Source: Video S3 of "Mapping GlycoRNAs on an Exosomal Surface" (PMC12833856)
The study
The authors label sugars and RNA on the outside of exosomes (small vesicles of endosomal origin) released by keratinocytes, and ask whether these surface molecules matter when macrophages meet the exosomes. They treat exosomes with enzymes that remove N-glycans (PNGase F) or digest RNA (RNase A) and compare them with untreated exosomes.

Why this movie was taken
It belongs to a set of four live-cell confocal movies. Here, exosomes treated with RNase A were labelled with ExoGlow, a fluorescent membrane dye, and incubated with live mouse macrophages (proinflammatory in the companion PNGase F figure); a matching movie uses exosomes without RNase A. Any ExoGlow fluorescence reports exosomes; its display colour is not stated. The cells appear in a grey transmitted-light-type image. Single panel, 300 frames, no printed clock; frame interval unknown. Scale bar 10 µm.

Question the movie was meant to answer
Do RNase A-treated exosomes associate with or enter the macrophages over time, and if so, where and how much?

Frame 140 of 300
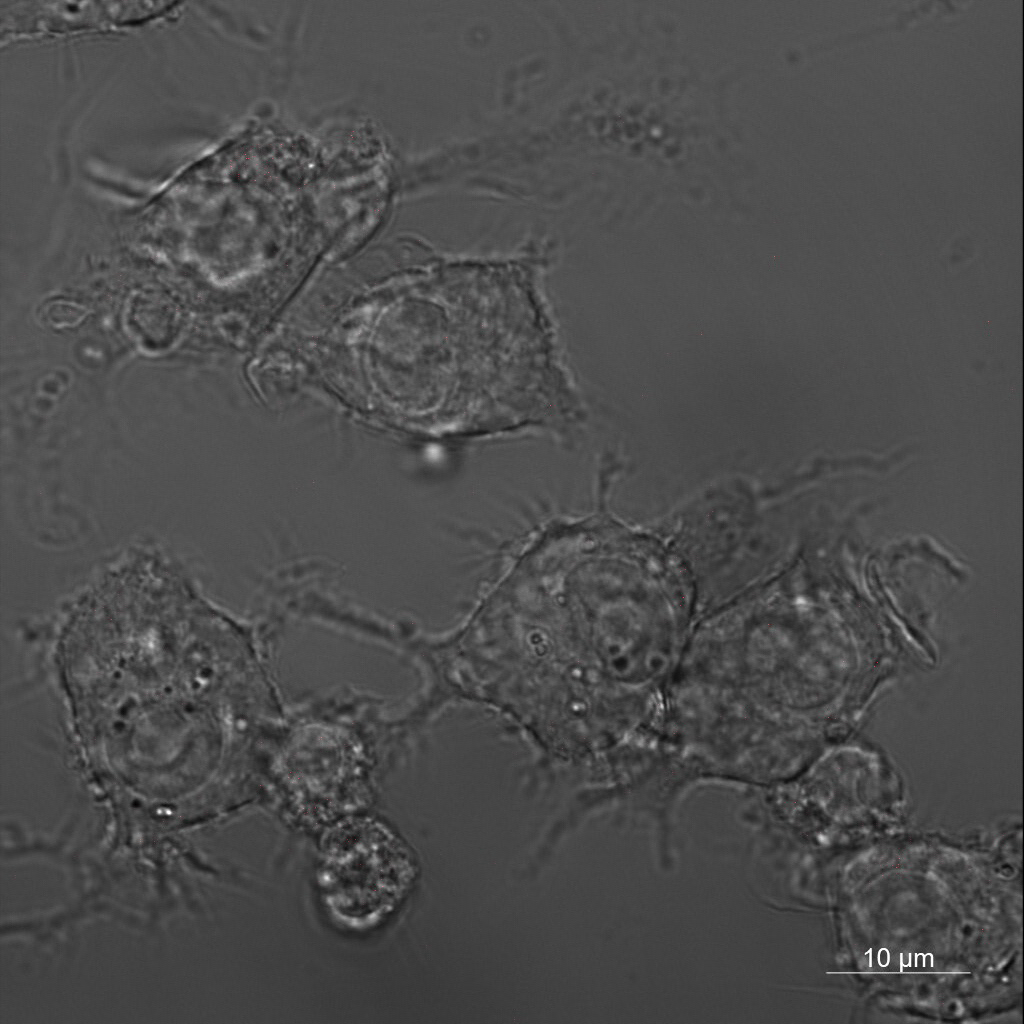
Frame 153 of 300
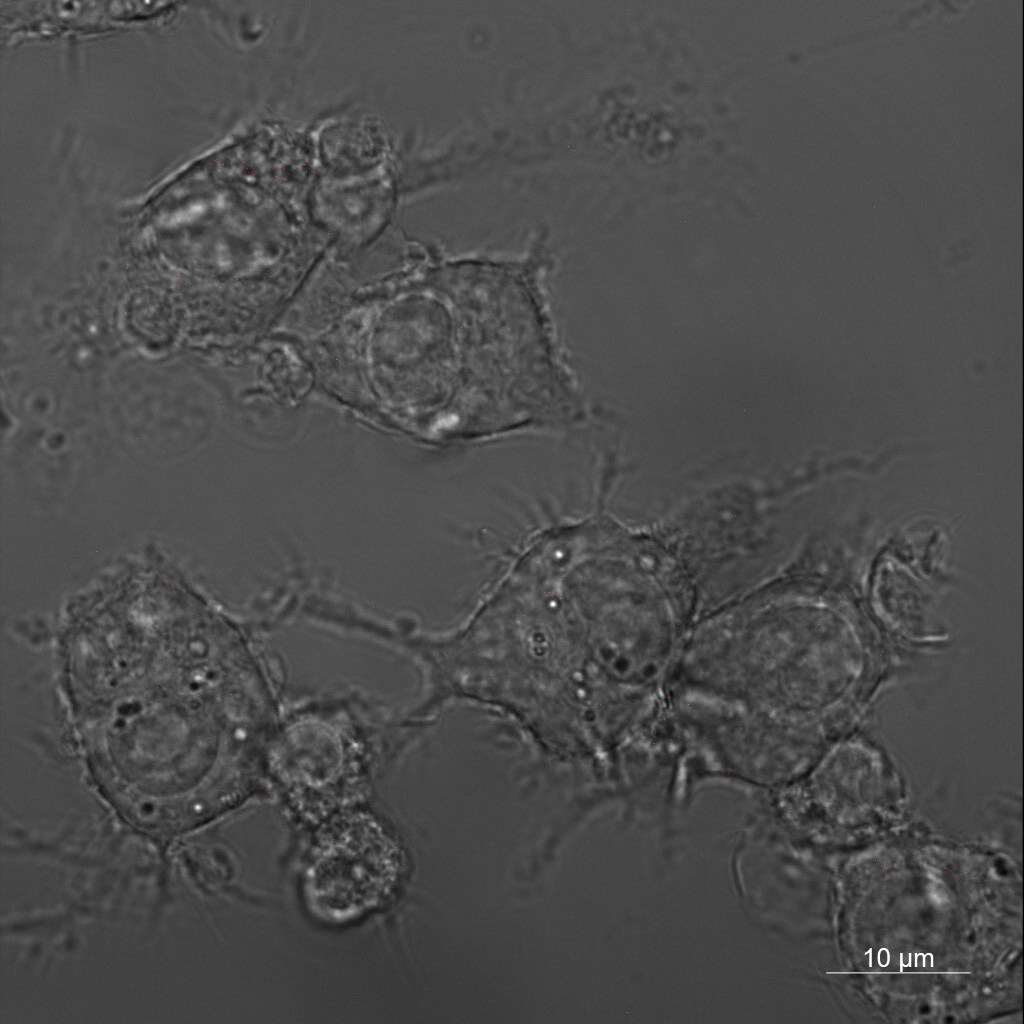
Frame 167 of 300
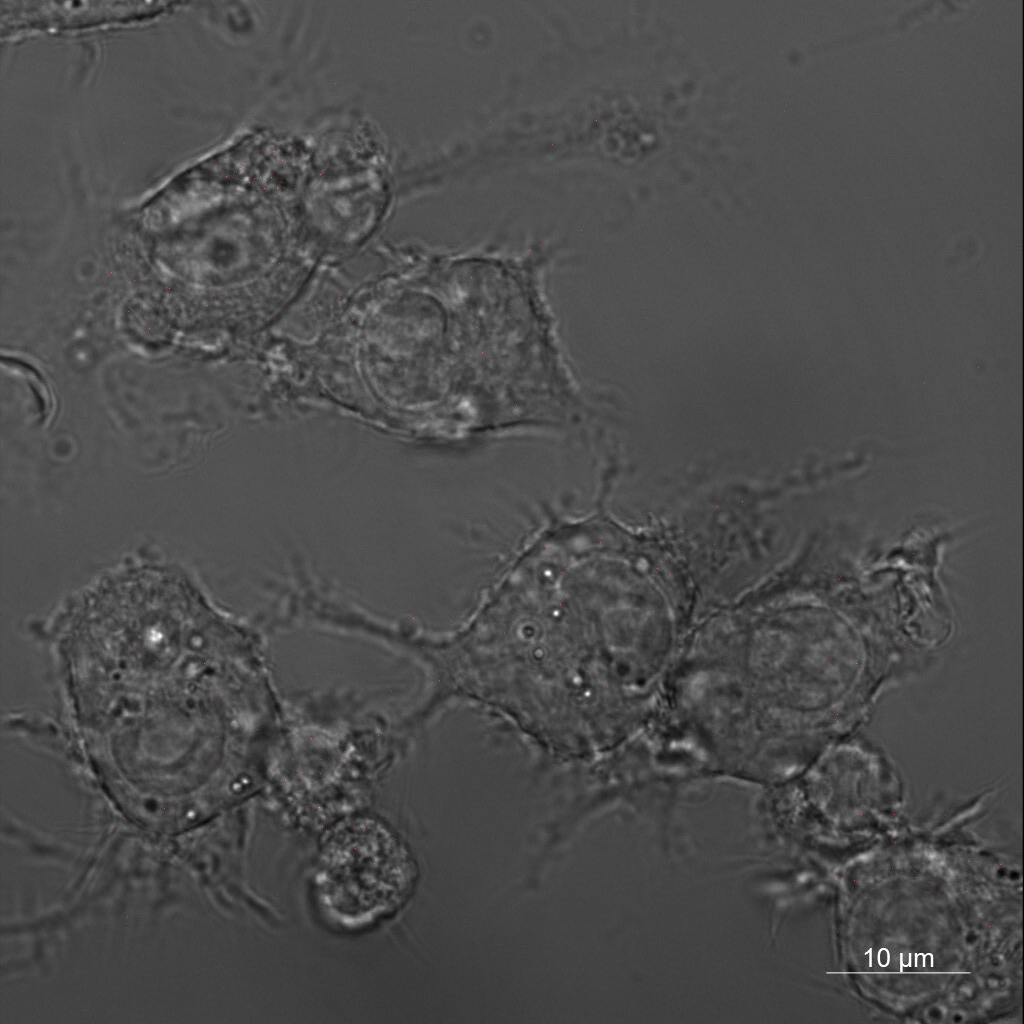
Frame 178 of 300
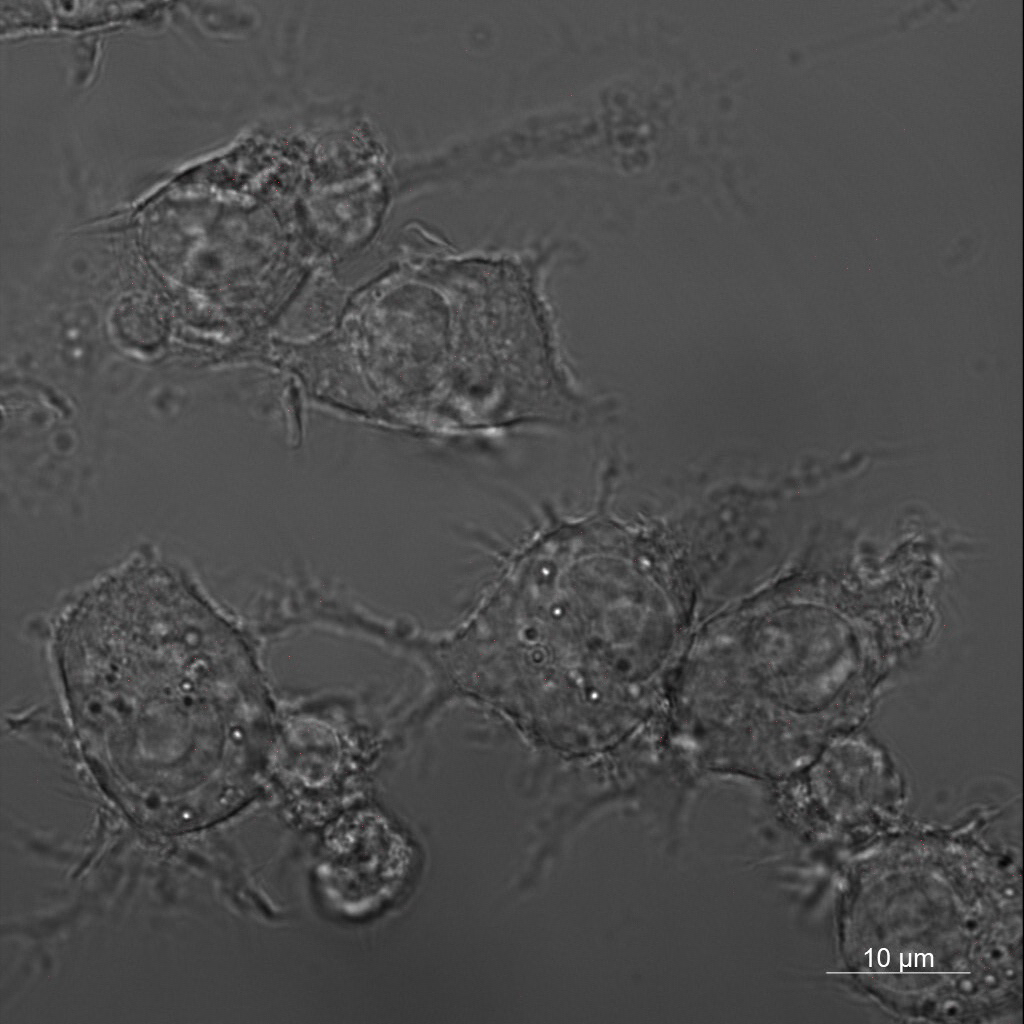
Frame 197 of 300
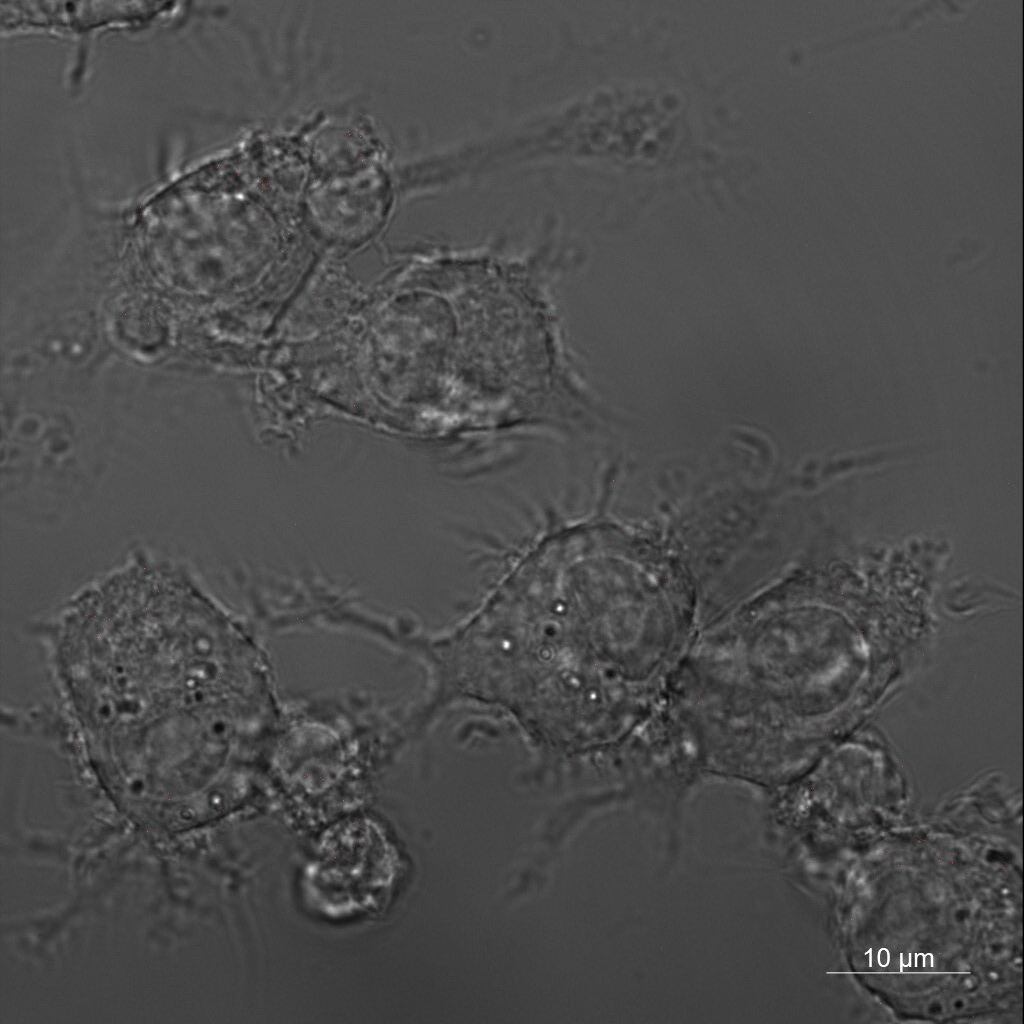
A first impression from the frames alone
One compact ExoGlow focus stays beside the nucleus while the membrane around it keeps moving. Notes: specks recur at one site about a micrometre across from about frame 131, dim at 211-240 and return at the same site. Known: endocytosed cargo often ends in perinuclear endosomes or lysosomes, and lysosomes can autofluoresce. Inference: a lasting internal source fits better than exosomes riding on ruffles. It is the only plausible captured-exosome site in the field. It appears after total signal had fallen, so movement into the focal plane is a serious alternative.

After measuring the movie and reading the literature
A lasting red dot beside one nucleus
In 1 of the 7 cells or bodies measured, a red spot about a micrometre wide really does persist beside the nucleus for the second half of the movie, but without cells given no exosomes nobody can say whether it is captured exosomes or the cell's own glow.

The tests that would name this spot cannot be run: there is no dish without exosomes, no lysosome marker, no second emission band and no readable z-stack. What follows concerns one spot in one of seven measured cells or bodies.

The spot itself is real. Single frames show scattered red pixels, but averages show a round focus about 1 um wide beside the nucleus of the uppermost macrophage, growing over frames 121-151 and lasting to frame 300. Its tracked sum over frames 131-300 is 838 per frame; the brightest of 2,582 cytoplasmic control discs reaches 298. Chosen on odd frames and measured on even ones, it stands out in 7 of 8 twenty-frame windows after frame 140 and drops out of the top two sites in the eighth. It moves about 2 um with the cell, dims by about half at frames 211-240 and returns. Grey matching does not remove it. It is not the field's only candidate: an early spot in the same cell was nearly as strong, and a neighbour in the same granule band matched it while it was dim.

Its cause is open. The cells show weak cytoplasmic red with dark nuclei from frame 1 and no outline staining. In the companion movie without RNase A, 9 of 25 compact early spots pass a held-out test before most of the exosome rise, so small red spots need not wait for that rise. That favours the cell's own glow. But this comparison is weaker than it first looked: none of the 25 is as bright as this focus, the strongest lie at edges or processes, and several fade. Sharpness of the grey image does not follow the focus, so movement into the focal plane is unsupported. Red in 2 of 7 regions ends above its starting level, so slow late arrival is not excluded.

I put endogenous granule glow at about 50%, captured exosomes or dye at about 33%, and engulfed debris at about 10%; these are judgements. Entry, organelle identity and reason for onset are untested.

The paper reports compromised uptake and plots this field as flat. Its end-point z-stack shows no visible red, but the printed tiles are too coarse to exclude a small dot. Its labelling check shows only PNGase F. Endolysosome clustering and autofluorescent material in macrophages are known. What remains is a modest caution: a red speck in this assay is not evidence of uptake without a cells-only control, and the flat field average does not exclude uptake in single cells.

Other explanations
1) ExoGlow exosomes or free dye gathered in a perinuclear endolysosome: about 33%. For: position, size, persistence, gradual growth over 121-151, known clustering of endolysosomes in RAW cells, no S4 early spot as bright, no sharpness change. Against: no inbound focus seen; the field shows no S4-like rise; this cell's total red ends below its start (0.220 to 0.145). 2) Engulfed debris: about 10%. For: a rounded red body in the field whose signal swings 0.14-0.44. Against: no engulfment identified at the site. 3) Surface patch or ruffle: about 5%; it lasts about 170 frames, but no z. 4) Noise, hot pixel or overlay: about 2%; it moves, survives held-out frames and grey matching.

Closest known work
Nearest: PMC12833856 (source, opened): same field and intensity trace; left over is one persistent focus hidden in the field average. PMC10354229 (opened): endolysosomes cluster near the nucleus in activated macrophages, with RAW cells; same place and cell line, no exosomes or autofluorescence. PMC3265176 (opened): macrophages form lipofuscin-like autofluorescence after phagocytosis (488 nm excitation; 533 and 585 nm); same principle, other cargo, four days. PMC5699187 (opened): contaminants take up lipophilic dye and confound uptake assays; no such focus in the passages read. PMC11544725 (opened): same group, same ExoGlow kit and dose in macrophages; no such focus in the passages read. PMC8973892 (search abstract only): autofluorescent granules confound microglial fluorescence. What is left as new is one cell, of unknown cause.

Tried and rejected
Noise or hot pixel: rejected. Overlay bias: present but insufficient. Grey level causing the 211-240 dip: mean grey was 63, 63, 48 there against 75-78 shortly before, darker not brighter, so rejected. Axial movement by grey sharpness: no correlation, so my first account lost support. My first S4 comparison was biased by choosing and measuring on the same frames; replaced by held-out values. Whole-cell sum cannot separate uptake from redistribution, because the focus is a small part of it. Search for RAW 264.7 autofluorescence: no direct match.

